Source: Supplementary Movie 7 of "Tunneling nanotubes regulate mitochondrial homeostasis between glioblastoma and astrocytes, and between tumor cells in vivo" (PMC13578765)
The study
The authors film live human glioblastoma cells, alone or with mouse astrocytes, to study tunneling nanotubes (TNTs, thin membrane bridges between cells), their cytoskeleton and the movement of mitochondria. They also image tumors in living mice.

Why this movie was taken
It belongs to the part comparing TNTs of different cytoskeletal composition. The cells are patient-derived glioblastoma stem cells, GSC (-), with no drug treatment mentioned. Live dyes label mitochondria (MitoTracker Red, red), actin (CellMask Actin 670, blue) and microtubules (SPY555-Tubulin, green); overlapping signals give mixed colours. Left: overview, scale bar 10 µm. Upper right: magnified, rotated view of the region between two cells, with a circle marking a tracked mitochondrion; the meaning of the circle's colours is not explained. The lower right is black in the first and last frames. Frames are 2 min apart; the printed clock, apparently h:min, runs from 00:00 to 01:00, although the legend says 54 min.

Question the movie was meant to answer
Which cytoskeletal labels are present in the connection between the two cells, and what does the marked mitochondrion do over time?

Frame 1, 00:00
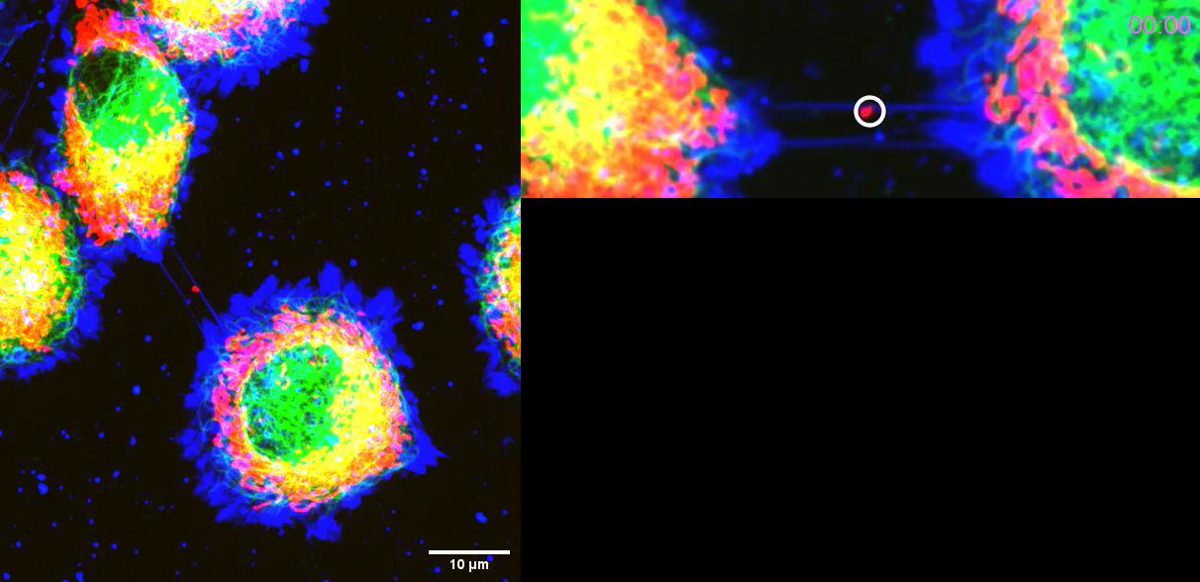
Two patient-derived glioblastoma stem cells are joined by two thin, nearly parallel, actin-labelled bridges spanning a gap of roughly 10 µm, and one bridge already holds a mitochondrion. In each cell body, mitochondria crowd around the nucleus among microtubules, whose fine filaments curve toward the periphery. The edge beyond them is mostly actin, in ruffles and small pointed protrusions, so the bridges emerge from an actin-rich cortex that few mitochondria occupy.

In most cells, kinesin and dynein carry mitochondria long distances along microtubules, while myosins and actin assembly usually move them over shorter ranges. A bridge's cytoskeleton could therefore determine whether a mitochondrion crosses, how fast, and in which direction. That is what the movie probes.

At time zero the bridges carry the CellMask Actin signal with no evident SPY555-Tubulin signal, although one or a few microtubules could be too dim to see beside the bright cell bodies. The circled mitochondrion is a single compact body about midway along one bridge, separate from both mitochondrial networks. It has presumably entered from one of the cells, but a still frame cannot show which one, whether it is moving or stalled, or whether the bridge is open to both cytoplasms.

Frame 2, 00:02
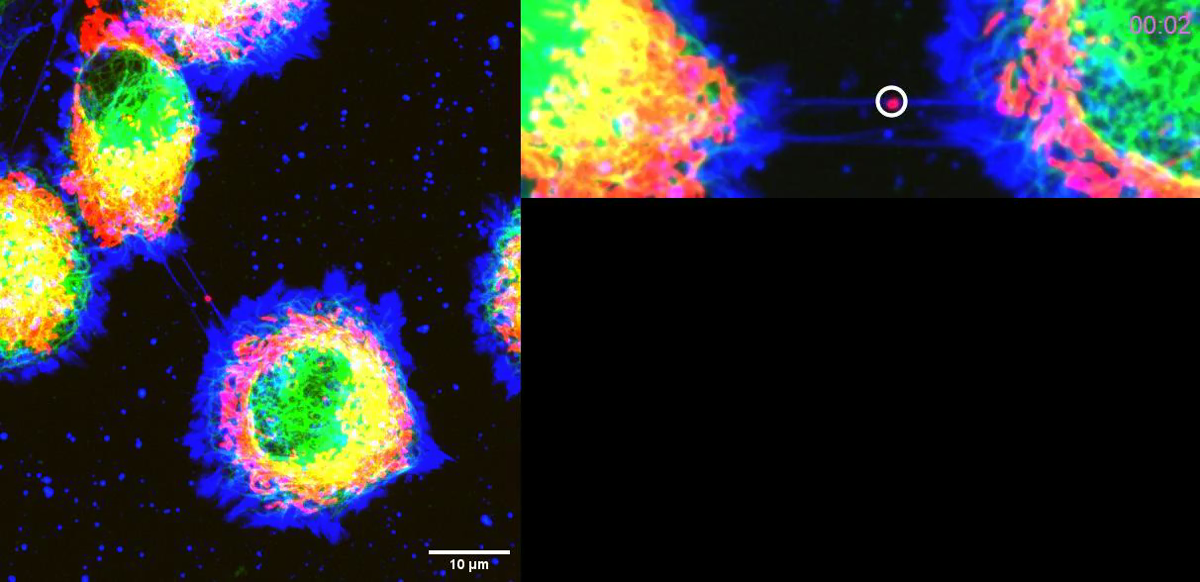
The mitochondrion in the bridge moves toward the lower cell. Once the small drift of the whole field is discounted, using the specks on the substrate, it has advanced by about a micrometre in 2 min while staying a single compact body. It has not yet reached that cell's actin-rich edge.

That averages about 10 nm/s, far below the 0.5–1 µm/s typical of kinesin or dynein runs in other cells. Slowness alone does not exclude microtubules, however: mitochondria in microtubule-dependent nanotubes elsewhere average only about 18–28 nm/s (PMC5833423, PMC11011538), and frames 2 min apart could hide fast runs, pauses or reversals. What favours actin here is the composition of the bridge, which still shows CellMask Actin and no evident SPY555-Tubulin. A myosin walking on actin, or flow of actin or membrane along the bridge, is therefore a plausible driver, though an undetected microtubule remains possible.

Both bridges stay attached while the cells' ruffles remodel. The direction suggests the upper cell as donor, but a mitochondrion from the lower cell could also be returning.

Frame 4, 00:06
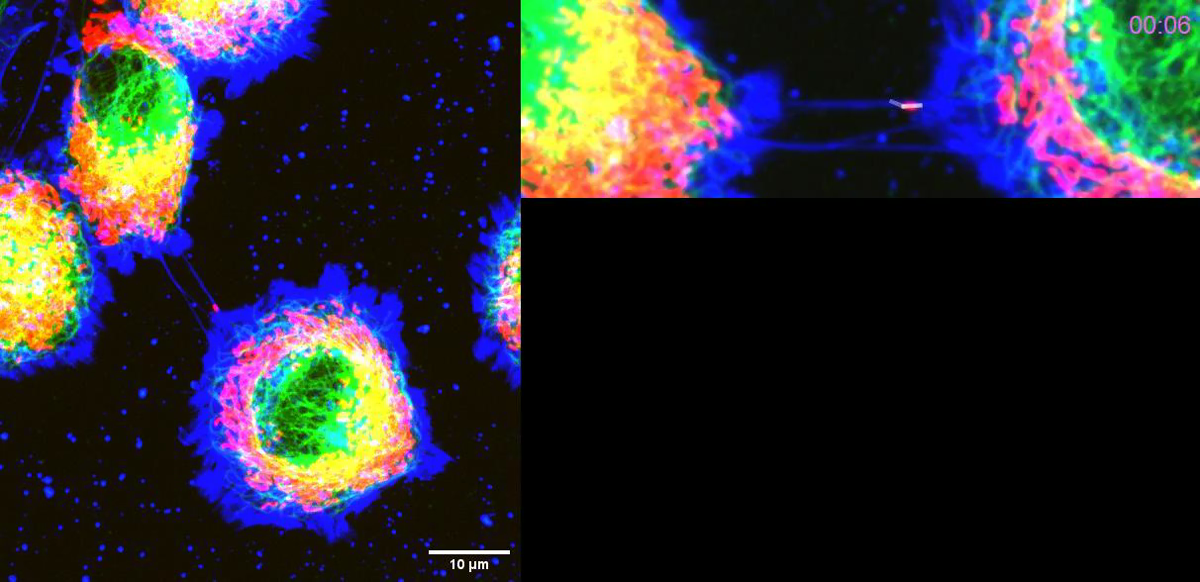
The mitochondrion keeps moving toward the lower cell and now lies just outside its actin-rich edge, still apart from that cell's mitochondrial network. It covers roughly 1.5 µm in 4 min, about 6 nm/s, with no reversal between frames. That consistency favours sustained transport over random jiggling, though pauses and brief runs could still be hidden. It remains one compact body, slightly drawn out along the bridge to about 1.1 by 0.8 µm, as expected if the thin tube or the pull along it shapes it.

The receiving cell also closes part of the distance: its actin-labelled edge spreads 1–2 µm toward the donor around the bridge's base. Actin polymerisation probably drives this spreading, and flow of actin or membrane at the base could help pull the mitochondrion in, alongside or instead of a myosin.

The upper cell builds a broader ruffle at its bridge base, and a fine actin-labelled strand that forks off the neighbouring bridge toward the receiver becomes clearer. SPY555-Tubulin is still not evident in the gap, although filaments extend into the lower cell's margin, where microtubule motors might later take over.

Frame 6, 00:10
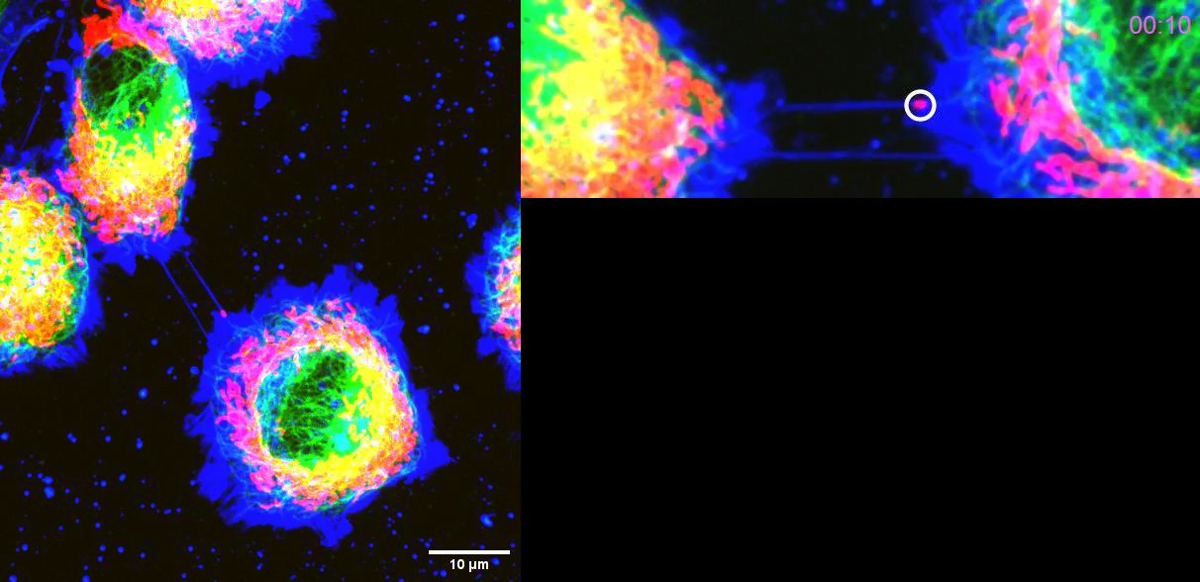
The mitochondrion continues toward the lower cell and now abuts its actin-rich margin as a small, compact body, not yet joined to the mitochondrial network. Relative to the substrate it advances about 1.2 µm in 4 min, roughly 0.4 µm in the first 2 min and 0.8 µm in the second, so the transport is uneven.

The receiving cell's edge stops spreading: one side of the bridge's base slips back by about half a micrometre in the first 2 min, and the edge then stays put while the mitochondrion makes most of its advance. Retraction of the edge therefore does not explain that step. A myosin on actin, or flow of actin or membrane within the bridge, remains more likely.

The fine strand swings against the neighbouring bridge and nearly merges with it. Lateral adhesion probably zips them together; in cultured neuronal cells, TNTs are often bundles of thinner tubes held together by N-cadherin-positive threads (PMC6341166). The upper cell's ruffle withdraws, but its bridge persists, still without evident SPY555-Tubulin.

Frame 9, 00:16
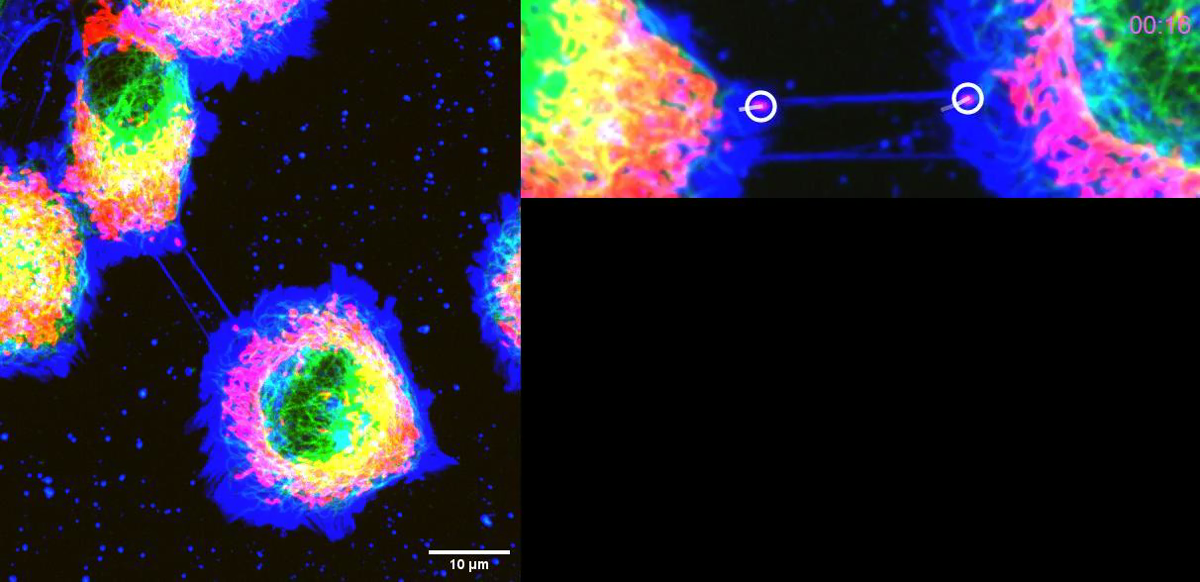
The first mitochondrion crosses into the lower cell, while the upper cell sends a second one toward the same bridge. The first advances about 2.3 µm in 6 min, slowing to roughly two-thirds of its speed after the first 2 min, and now lies within the CellMask Actin-rich margin, short of the mitochondrial network. The receiving edge draws back by about 1–1.5 µm around the bridge's base, but the mitochondrion gains about 1 µm on it, so retraction alone does not explain the movement; a myosin or inward actin flow probably contributes.

The second emerges from the border of the upper cell's network at 00:12, stands clear by 00:14, and moves toward the bridge base at about 8–9 nm/s. Fission probably freed it, though no cut is resolved. This strengthens the case for the upper cell as donor, but the second has not entered the bridge.

The fine strand joins the neighbouring bridge on one side but splays apart toward the lower cell, so its earlier near-merger was incomplete or reversible. SPY555-Tubulin remains undetected in the gap.

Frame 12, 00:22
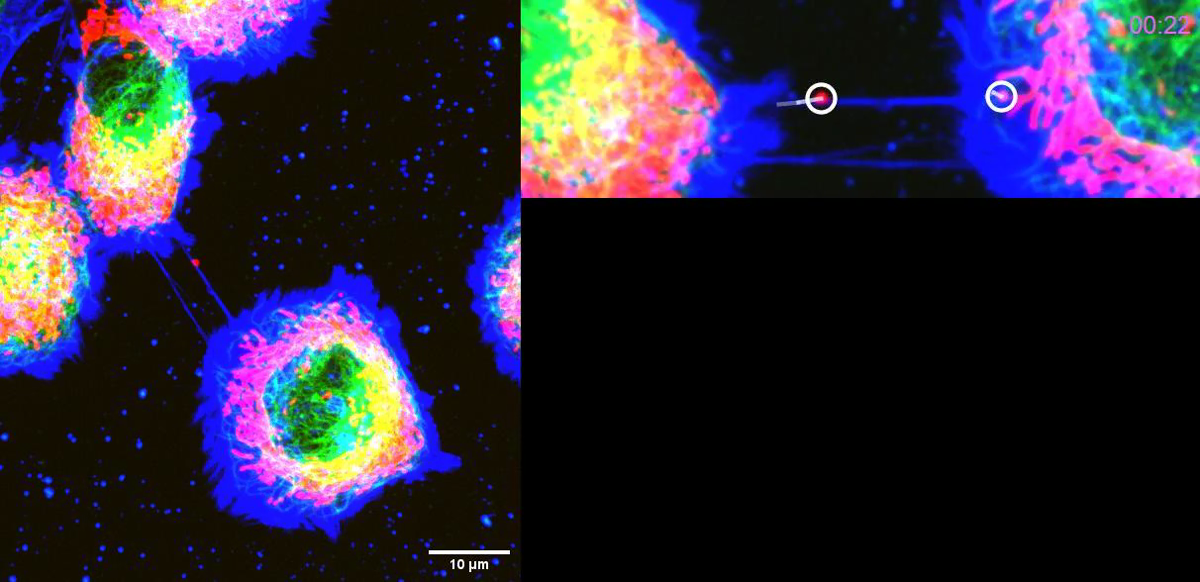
The upper cell now releases the second mitochondrion into the gap along the first one's path, confirming that cell as its source. The mitochondrion leaves the actin-rich margin between 00:18 and 00:20, and covers about 3.3 µm in 6 min relative to the substrate (9 nm/s), speeding up slightly without reversal.

The CellMask Actin strand stays continuous behind it to the upper cell, though fainter than ahead, so the bridge remains attached at both ends and is probably thinner on the donor side. From 00:20 the mitochondrion lies slightly to one side of the actin strand, as if it bulges the membrane tube. A small swelling without mitochondrial signal shows on the bridge about 4 µm ahead by 00:22. A myosin walking on actin and sliding of actin or membrane along the bridge both remain possible; SPY555-Tubulin is still not evident.

The first mitochondrion goes about 1.7 µm deeper, slowing after 00:18, and from 00:20 touches the tip of an outlying mitochondrion of the receiving network. The signals meet, but this does not show fusion. The neighbouring bridge stays attached.

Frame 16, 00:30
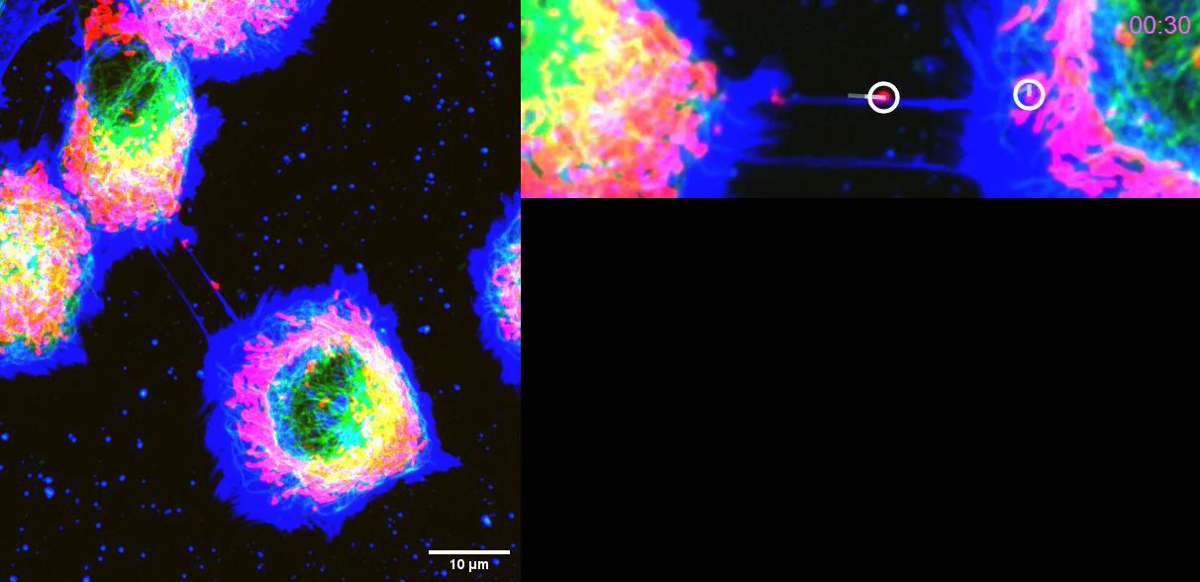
The upper cell now feeds a third mitochondrion toward the same bridge, so the transfer is a series rather than a single event. The third shows in the donor's actin-rich margin at 00:24 and reaches the bridge base by 00:30. The second covers about 3.8 µm in 8 min, slower at first, then about 8–9 nm/s. The third follows 6–6.5 µm behind at a similar pace, as expected if both ride one moving actin or membrane carrier, although similar myosins could also produce this.

A CellMask-positive swelling with no mitochondrial signal travels ahead of the second in the same direction, about 2.8 µm in 8 min (6 nm/s). The bridge therefore moves membrane or actin, or another cargo, toward the receiver as well as mitochondria, which favours a shared carrier. The mitochondrion gains about 1 µm on it, so the carrier is not rigid. Behind the second mitochondrion the actin strand thins and dims toward the donor but stays continuous; SPY555-Tubulin is still not evident in it.

The first mitochondrion merges with the outline of the receiver's outlying mitochondria by about 00:24–00:26 and can no longer be followed on its own, although the circle still marks its supposed position. This is contact or overlap; fusion is not resolved.

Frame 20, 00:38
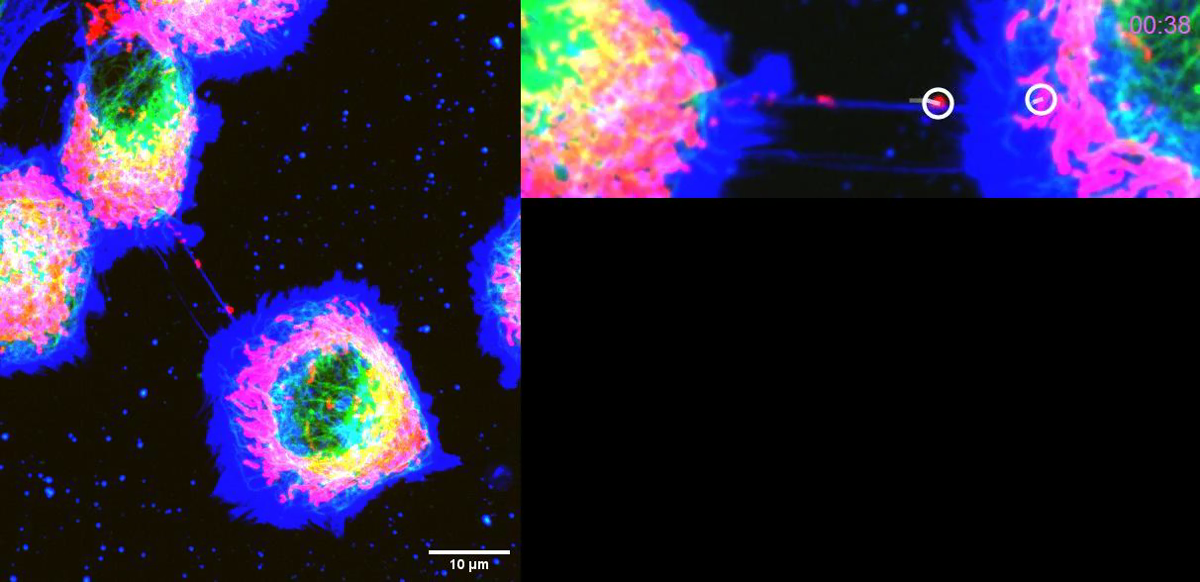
The donor cell keeps loading this bridge: behind the second and third mitochondria, smaller MitoTracker-positive bodies appear from 00:32 in its actin-rich margin and file toward the bridge base. They may be fragments of the network's edge, though fission is not resolved. The third mitochondrion enters the open span, and the second closes to about 1.5 µm from the receiver's edge.

These two advance 3–3.5 µm in 8 min (6–7 nm/s), staying about 7 µm apart and both slowing slightly. Such matched movement strengthens the case for a shared actin or membrane conveyor over independent motors. The receiver's edge hardly shifts, so its retraction is not needed to explain this pull.

SPY555-Tubulin reaches the donor's margin behind the bridge but is not evident in the bridge, so microtubules could help deliver mitochondria to its entrance.

The neighbouring bridge behaves differently. One of its strands ends in mid-span at 00:32, and the swelling at its tip draws back about 4 µm toward the donor by 00:38 (roughly 12 nm/s), while another strand still spans the gap. A broken or unattached strand is probably retracting, or a swelling is sliding along a strand too thin to see. The two bridges can thus carry material in opposite directions between the same cells.

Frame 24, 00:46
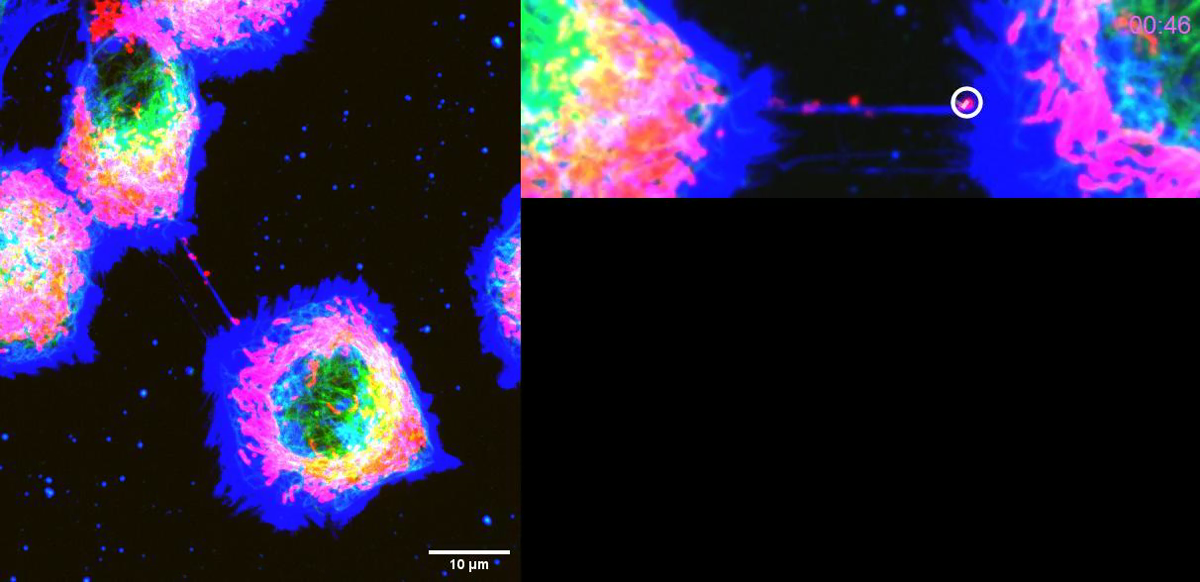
The upper cell keeps filling the bridge while delivery at the far end slows. The second mitochondrion reaches the receiver's actin-rich edge, but it and the third cover only about 1.6 µm in 8 min (3 nm/s, half their earlier pace) and keep nearly the same spacing, again suggesting shared transport.

The smaller mitochondria behind them enter the open span, uncovered partly as the donor's ruffle withdraws. They travel about 2.4 µm and close on the third, so one rigid conveyor no longer fits. Transport probably varies along the bridge, through stretching or local actin flow, or each mitochondrion has its own myosins.

From 00:40 a fainter fragment travels about 1 µm ahead of the third, possibly split from it by fission. CellMask Actin strengthens along the bridge, and until 00:44 it is brighter behind the third than just ahead of it. Debris on the substrate loses signal meanwhile, so this is unlikely to be staining; filaments or membrane probably enter with the cargo. SPY555-Tubulin is still not evident.

In the neighbouring bridge the swelling reaches the donor side at 00:40; a swelling then runs about 3.5 µm toward the receiver along another strand by 00:46 (14 nm/s), so movement there reverses. Its strands fade, but so does the debris, so detachment need not follow.

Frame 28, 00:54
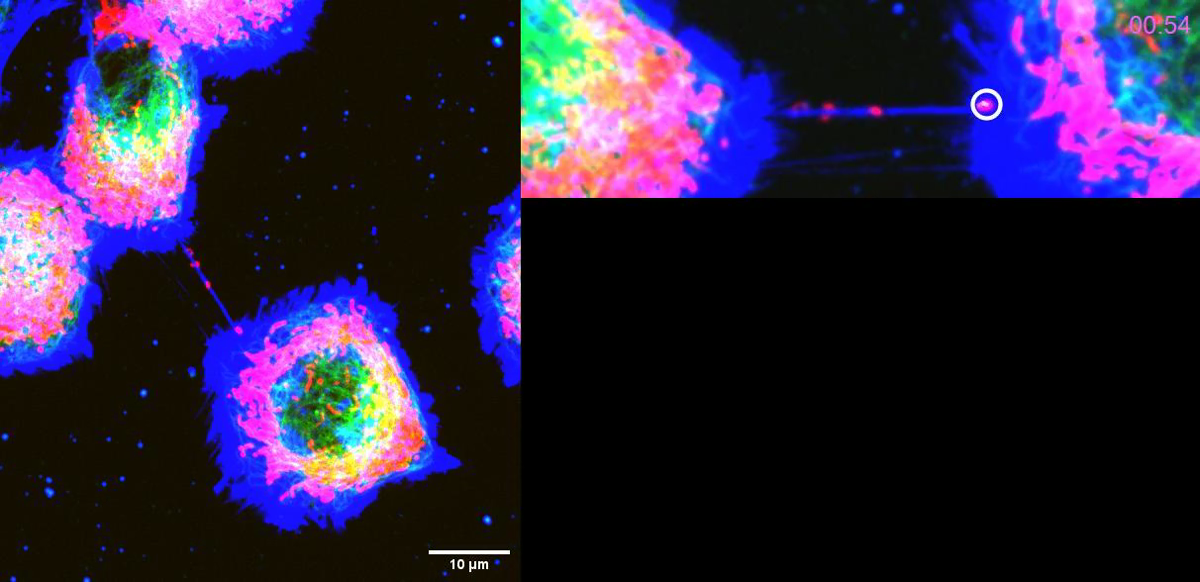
The receiving cell takes in the second mitochondrion, which now lies about 1 µm inside its CellMask Actin-rich margin, still several micrometres short of the main mitochondrial network. The cell's edge ends up about where it began, so inward transport, not spreading of the cell, accounts for the entry.

That transport remains slow: the second and third mitochondria each advance 1–1.2 µm in 8 min (2–3 nm/s) and end with nearly the same spacing. The smaller mitochondria behind them advance mainly in the first 2 min. Over the last 2 min the second still creeps inward while the third and the nearer small ones slip back by about 0.3 µm, fitting a stretchable carrier, local actin flow or separate myosins. SPY555-Tubulin is still not evident in the bridge.

The third's faint companion, which led it by 0.8–1 µm along the bridge until 00:50, joins its outline at 00:52 and is no longer separate at 00:54. It may have fused with the third or come to overlap it. Its steady lead over several frames makes a doubled image of a swaying bridge unlikely.

The strands of the neighbouring bridge still span the gap to the donor, faintly.

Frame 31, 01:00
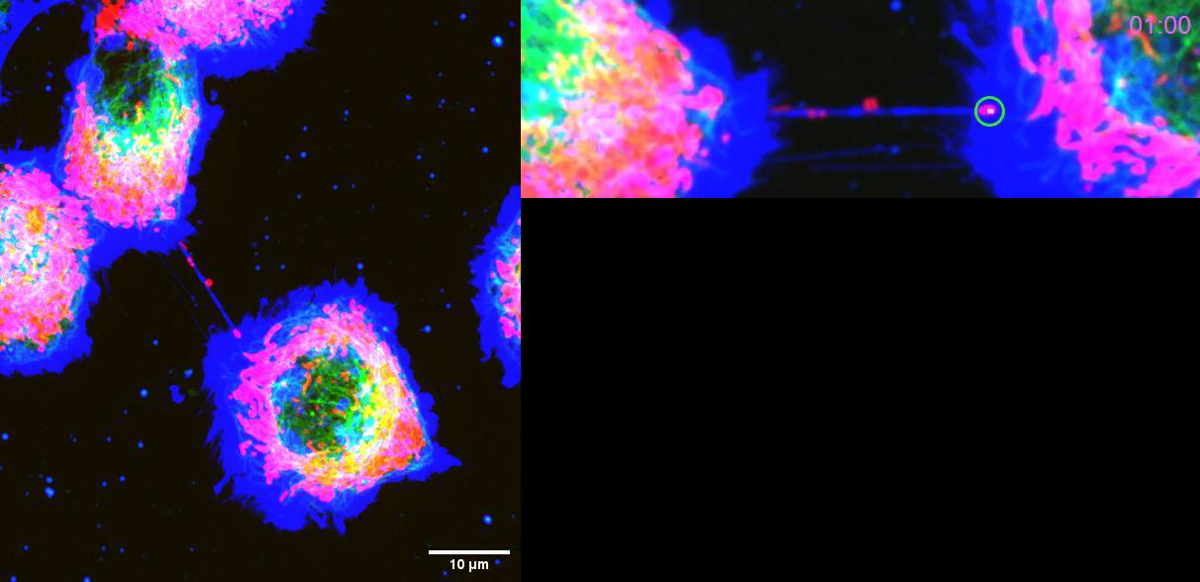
Transport stalls at the receiver and partly reverses near the donor. The circled second mitochondrion creeps about 0.4 µm further into the receiver's CellMask Actin-rich margin in the first 2 min, then stays put, ending a few micrometres short of the main network. The third stays nearly still. The smaller ones slide back: the hindmost retreats steadily by about 0.9 µm, to the donor's edge, and those nearer the third by about 0.5 µm, mostly in the last 2 min. Traffic toward the receiver is therefore not strictly one-way.

This divergence argues against one rigid conveyor. Elastic recoil, opposing actin flows from the two ends, or separate myosins could explain it.

The third mitochondrion rounds up from 00:56 and its outline grows by about 40% by 01:00, perhaps through swelling or after absorbing its companion. It again sits to one side of the actin strand, but it and the second rode similarly off-axis while they were moving, so a local membrane bulge is not new and need not be what hinders passage; bridge sway between channel exposures could also add to the offset.

The bridge remains CellMask Actin-positive without evident SPY555-Tubulin, so slow, uneven transfer needs no detectable microtubules, though a faint one remains possible.

